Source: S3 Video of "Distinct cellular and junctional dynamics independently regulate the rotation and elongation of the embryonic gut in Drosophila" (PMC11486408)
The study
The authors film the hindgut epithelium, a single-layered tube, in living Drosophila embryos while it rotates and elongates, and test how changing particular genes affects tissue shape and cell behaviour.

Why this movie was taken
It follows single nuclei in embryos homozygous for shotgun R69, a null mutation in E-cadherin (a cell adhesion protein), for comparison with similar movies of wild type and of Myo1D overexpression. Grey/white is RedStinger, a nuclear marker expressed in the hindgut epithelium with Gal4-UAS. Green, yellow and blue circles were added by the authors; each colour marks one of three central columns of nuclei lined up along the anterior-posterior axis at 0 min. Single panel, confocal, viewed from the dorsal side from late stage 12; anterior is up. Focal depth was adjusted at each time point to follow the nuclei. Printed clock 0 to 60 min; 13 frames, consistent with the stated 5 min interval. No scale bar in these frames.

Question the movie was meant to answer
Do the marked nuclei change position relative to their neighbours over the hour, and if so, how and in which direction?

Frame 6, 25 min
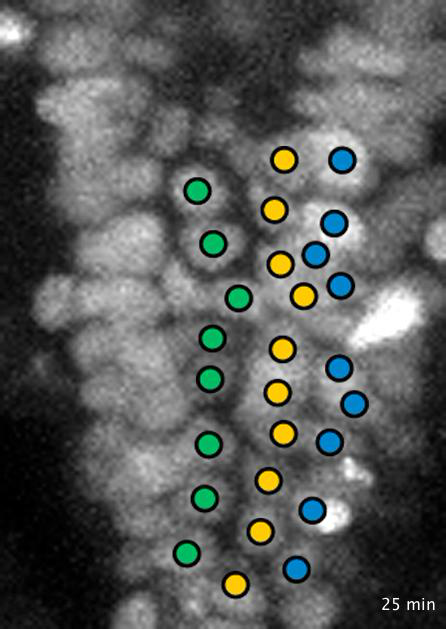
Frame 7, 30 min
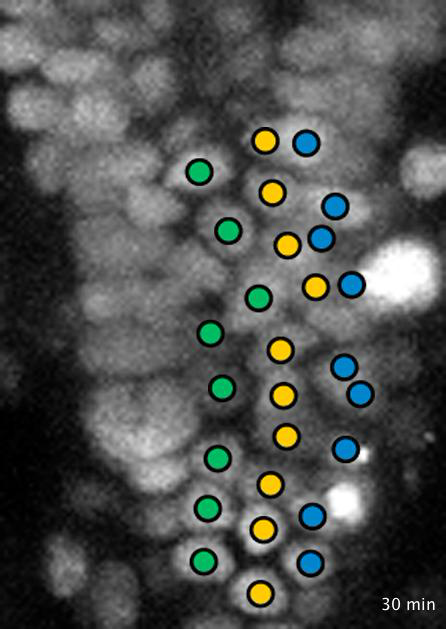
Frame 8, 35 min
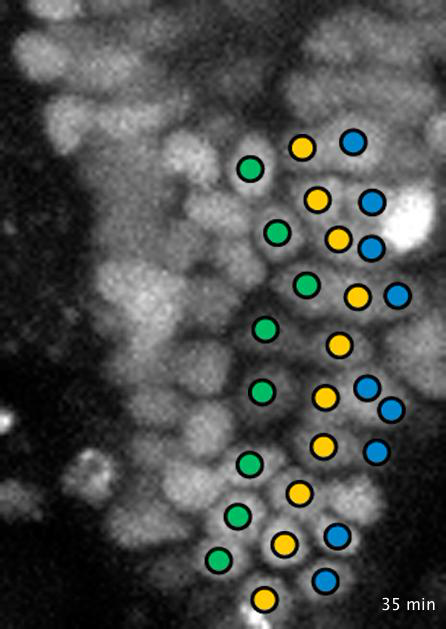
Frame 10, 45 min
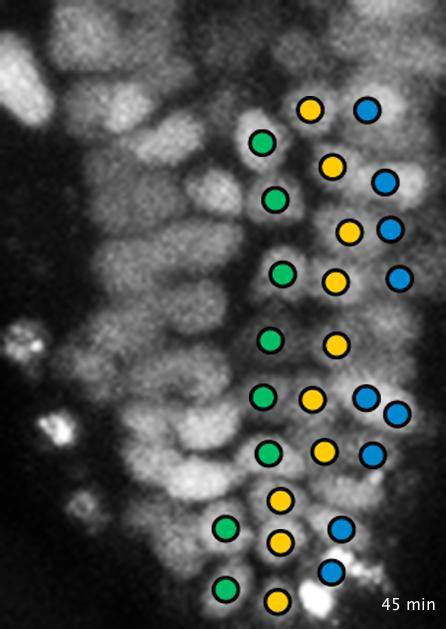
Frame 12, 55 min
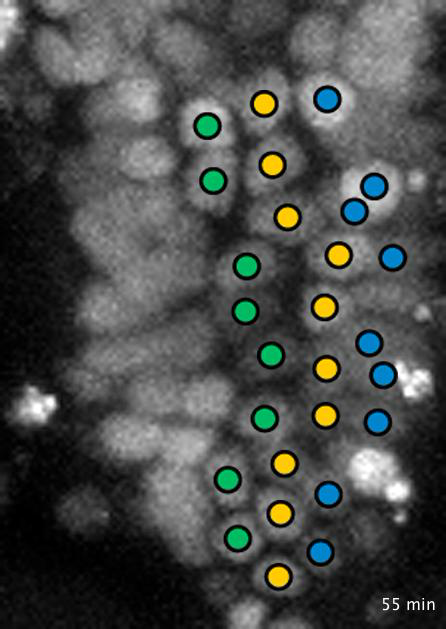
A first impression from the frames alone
Two opposite shear bands may cancel, hiding local sliding behind a near-zero net tilt. Frames: at 60 min all three columns share two sideways steps at matching rows. At the anterior step the front cells lie left of the cells behind, the wild-type sense. At the posterior step the front cells lie right. The posterior step is almost absent at 20 min, grows in the central and debris-side columns to 40-45 min and stays large to 55 min, even while end-to-end tilt reverses. The anterior step is present at 15-35 min, fades by 40-45 min and returns at the same row at 55-60 min. Inference: this mutant may lack consistent handedness between neighbouring blocks of cells rather than lack sliding, so averaging over a column would give a near-zero result. A bow in the tube would also give paired opposite steps. The earlier notes called the posterior step reversible, but it lasts at least 30 min.

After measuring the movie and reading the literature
Mutant's opposite sideways steps also without sliding
In the one E-cadherin-mutant fly gut whose nuclei could be tracked, three of three marked columns show two opposite sideways steps at 60 minutes, but one of four comparison guts, a drug-treated one that neither rotates nor slides, shows the same arrangement more strongly, so the steps are no evidence for hidden sliding in opposite directions.

The hindgut of a normal fly embryo twists as its cells shift leftward over the cells behind them. Without E-cadherin this shift is lost. The first reader saw two opposite sideways steps in a mutant gut and suggested that blocks of cells still slide, in opposite directions, and cancel.

The needed tests, 3D imaging of cell contacts and more mutant embryos, cannot be run: one mutant embryo is tracked, by nuclei only. Whether contacts slipped is therefore unknown.

The steps are there. All 27 markers were recovered in all 13 frames, and at 60 min three of three columns show -25, -42, -47 pixels in front and +30, +25, +36 behind, about half to one nuclear spacing. The front step was already present in two of three columns at 0 min, and grew in only two. The rear step grew in all three, but the reader's starting point, 20 min, was a dip. The two do not vary together (r about 0), unlike a cancelling pair.

Against hidden sliding: columns share their zigzag from the first frame (0.89). A gut treated with Y-27632, which neither rotates nor slides, shows the same order of steps, larger, from 10 min on (0.52 against 0.31 spacing), and a larger block-like change. It is the only one of four comparison movies to match in order and strength, and its untreated control was not opened. The paper scores neighbouring pairs rather than whole columns, and the published mutant spread is no wider than wild type.

Evidence the other way must be weighed. A smooth bow explains most of the rear step at 35-40 min, but less than half at 50-60 min. A block fits slightly better than a bow at 55-60 min, although over the last three frames together, with block position searched, the two cannot be separated (p=0.26). From 0 min the rear band looks sheared, not rotated; from 10 min it does not. The middle half of pair changes is wider in the mutant movie than in wild type (0.47 against 0.33 spacing), while the SDs are equal. Tube edges did not confirm bending.

What survives, movement both ways without a net direction, is close to what the source paper plots: near-zero pairwise displacement (Fig 1H) and boundaries turning either way about equally (Fig 2K). Only the arrangement in two rows is unreported, in one embryo. I read it as packing plus a bow and local shifts; opposite-handed blocks are possible but unlikely.

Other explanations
A. Opposite-handed sliding of neighbouring blocks: about 12%. For: shared rows, late local rear step, block fit at 55-60 min, row-free shear from 0 min; boundary turning both ways in E-cad (Fig 2K). Against: the paper scores neighbour pairs, not columns, so opposite bands should widen the spread, and the published E-cad box is not wider than wild type (about -0.8 to +0.9 um against -1.6 to +0.7, read by eye). In the movies the 30-min pair SD is 0.35 spacing (mutant, 48 values), 0.36 (wild type, 40) and 0.33 (Y-27632, 52); the IQR goes the other way, 0.47 mutant against 0.33 wild type and 0.44 Y-27632. One embryo each, so this is weak either way.
B. Bending or rolling of the tube seen from above, with focus changed per frame: a component of the best reading, perhaps 30% as the main cause. For: bow fit until 45 min; oblique lumen strip in another mutant, by eye. Against: points a, b, d and e above.
C. Local rearrangement or bright debris pushing nuclei: about 20%. For: debris beside posterior blue nuclei; 12.7% intercalation in E-cad; late steps are local. Against: green, on the far side, steps too. Not tested separately.
D. Marker error: about 5%. Order never changes and three columns agree.
B and C overlap the best reading, so the figures do not sum to 100.

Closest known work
Nearest: PMC11486408 (source, opened): same embryo; reports no net sliding (Fig 1H) and boundary turning both ways without bias (Fig 2K). Left as new: only the spatial arrangement into two opposite rows, in 1 embryo. PMC5997448 (opened, passages): defines cell sliding, shows reversed sliding in Myo31DF mutants and checks whether the hook shape gives apparent displacement by imaging the ventral side; no opposite bands within one gut in the passages read. PMC5104503 (opened, passages): chirality is cell-autonomous, and mosaic guts mix chiralities; not E-cad shear bands. PMC4682055 (listing only): LR-biased junction remodelling in genitalia; different tissue. Four searches found no report of opposite shear bands here.

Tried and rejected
Straight tilt alone: rejected (p=0.003). Tube edges as proxy for bending: too noisy. Deformation gradients: answer depends on reference frame. Power check: synthetic slip of 0, 0.3, 0.5, 0.7 and 1.0 spacing on frame 1 gives quadratic residuals 0.25, 0.29, 0.33, 0.37 and 0.45 (SD about 0.02); observed 0.23, 0.30 and 0.27 at 50, 55 and 60 min. So slips of 0.7 or more are disfavoured, about 0.3 fits 55-60 min, and 0.5 is not firmly excluded at 55 min. My earlier wording that the bow explains most of the later growth was too wide and is withdrawn for 50-60 min. Membrane movie S2: no countable steps by eye.

